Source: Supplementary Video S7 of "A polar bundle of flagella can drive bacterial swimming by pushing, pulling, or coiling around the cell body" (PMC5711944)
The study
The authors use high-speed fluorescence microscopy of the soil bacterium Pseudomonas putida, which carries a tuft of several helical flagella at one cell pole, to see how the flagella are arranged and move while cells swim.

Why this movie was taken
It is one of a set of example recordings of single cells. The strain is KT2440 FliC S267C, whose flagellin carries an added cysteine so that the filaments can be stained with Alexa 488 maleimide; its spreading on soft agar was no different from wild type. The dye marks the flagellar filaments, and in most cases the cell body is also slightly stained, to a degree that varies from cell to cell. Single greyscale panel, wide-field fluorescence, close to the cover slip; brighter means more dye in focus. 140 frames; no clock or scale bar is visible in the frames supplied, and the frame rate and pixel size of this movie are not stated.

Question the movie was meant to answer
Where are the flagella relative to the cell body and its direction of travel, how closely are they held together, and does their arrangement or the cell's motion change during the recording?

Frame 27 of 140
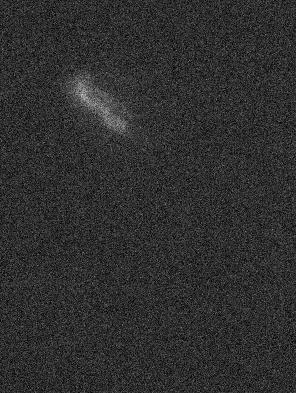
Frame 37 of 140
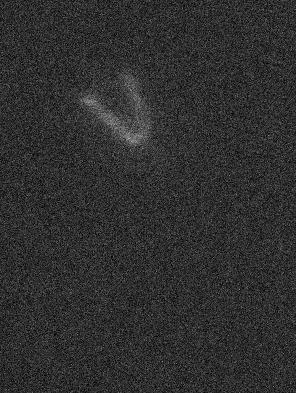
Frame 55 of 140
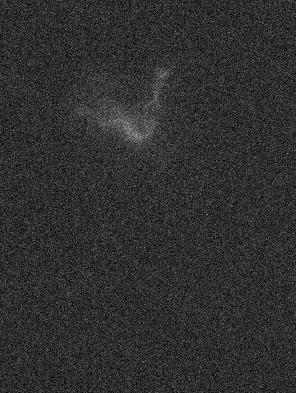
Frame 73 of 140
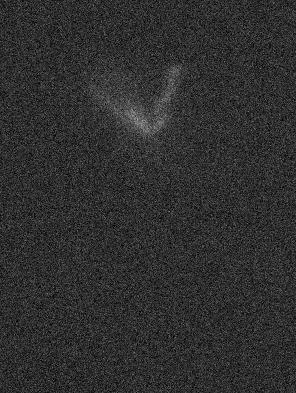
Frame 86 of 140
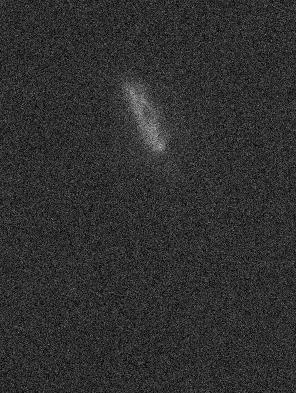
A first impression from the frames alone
Run, stall with wide tuft splaying, rapid regathering and a second run with the same end leading. Seen: the compact filament group opens through a loop (36) into a V (37) and reaches about a right angle. The shared base makes no directed progress for about 45 frames. Both arms are on one axis by 84 and the same end leads again. Opening, stall, closing and restart coincide, and no reversal, pulling or wrapping appears. Established: polar motors can pause, reverse or fall out of step. Inference: loss of co-rotation abolishes thrust and its return restores it. The background does not predict a long splayed pause that ends without a change of swimming mode.

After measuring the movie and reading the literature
Bacterium stops, its flagella spread, then regather
In one recorded cell, a swimming soil bacterium halts for about 45 video frames while its tail filaments fall open into a V, then the filaments quickly come back together and it swims on with the same end in front, which the authors already describe for this very video as a pause of the flagellar motors.

First, the limits: motor rotation, the proposed cause, cannot be read from this file, and the wide V is 1 event in 1 cell.

The event is real. In the first run the bright filament group advances at 3.7 px/frame. It stops at frame 34.3 (bootstrap 33.5-35.2); its width, steady at 8.2 px, begins to rise at 35 and reaches 18 px by 40. The halt coincides with the opening or leads it by a frame or two. For about 46 frames the base moves at 0.35 px/frame, sideways and slightly back. Movement resumes at 80.6, and the filaments are compact again by 83-84. The same end leads, about 20° off the old heading. One detail is overstated: the arm axes are 50-60° apart, and only the outer envelope nears a right angle.

The V is not one filament group plus the body: both arms come out of one compact group, and a dim extension, probably the lightly stained body, remains ahead of the vertex. Glass contact is not excluded, but it does not explain why a turning bundle would open (inference).

Shape change between frames falls from 2.8 noise units in the run to 1.6 in the pause and returns to 2.9-3.4; simulated still images give 1.2-1.3. Both arms behave alike, 1.3-1.6 against a still floor of 1.1-1.2. So most run-like motion stops in both, which favours motors that largely stop over motors that turn out of step. The excess over the floor leaves room for Brownian flexing or slow rotation. I put motor stop at about 75%.

Video S6 shows the same drop in shape change in 4 of 4 slow phases, with partial fraying but no wide V. Against a strict link, the cell is slow yet compact in S6 frames 76-98, and whole-movie speed and width do not correlate as expected. Video S3 frays as it slows before reversing. Video S1 stays compact where sampled.

The source paper reports this outright: rotation may cease for longer episodes, 'resulting in a halt of the cell body and a gradual disassembly of the flagellar bundle', citing Videos S6 and S7. The supplement titles this movie 'Swimming as a pusher with loose bundle interrupted by a stop'. None of the six main figures shows the stop. Later modelling treats pauses and the turns they cause. Only the timing, quicker closing and a modest turn remain, from one event. This is an already described result.

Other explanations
1. Loss of co-rotation with motors still turning (the first reader's reading). For: the left arm fans from about frame 46; residual shape change above the still floor. Against: both arms lose run-type change to a similar degree, opening does not precede the halt, drift is only about 10% of run speed. About 15%.
2. Contact or sticking to glass stops the cell, then arms open. For: cell is close to the cover slip; halt may lead by 1-2 frames. Against: turning motors should keep a bundle (inference); the cell drifts and turns, and leaves cleanly. No height measurement, so not excluded. About 6%.
3. V = one filament group plus the cell body. Against: both arms arise from one compact group at 34-37, and a dim extension (about 5-6 grey levels) persists ahead of the vertex, also seen in runs. About 2%.
4. Brief undetected reversal within the stop. Against: retreat is only about 0.1 px/frame. About 2%.
5. Splice or focus artefact: no support. Under 1%.

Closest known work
Nearest: PMC5711944 (opened, the source): same event, same video, same account. Left as new: only frame-by-frame timing and angles of 1 event.
PMC9021275 (opened, passages): model of lophotrichous swimming with motor pauses; turn depends on start and duration of the pause. Same: pause reorients. Differs: a single elastic flagellum, so no splaying, and pause sits between modes.
PMC9765564 (opened, passages): P. putida runs interrupted by stops and reversals; no splaying in the passages read.
PMC13188907 (opened, passages): pauses of P. aeruginosa in agar with a single swinging filament; different mechanism and geometry.
PMC3747275 (abstract only): simulated bundles with mismatched torques slip and unbundle; makes rival 1 physically possible.

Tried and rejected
Opening clearly first: not found. Right angle between arm axes: measured 50-60°. One arm still turning while the other rests: residuals similar in both arms. Per-arm angular jitter (R 2.2°, L 1.2°): right arm larger, opposite to the left-fan idea, and dependent on the fixed 112° divide; not used. Speed-width correlation in S6 (+0.19, the wrong sign for the claim, confounded by defocus at the start) and S3 (about 0, with edge frames): do not support a simple link. S6 frames 76-98: slow but compact, against a strict link. Splice, repeated frames, intensity jump: none. Arm as cell body: rejected.

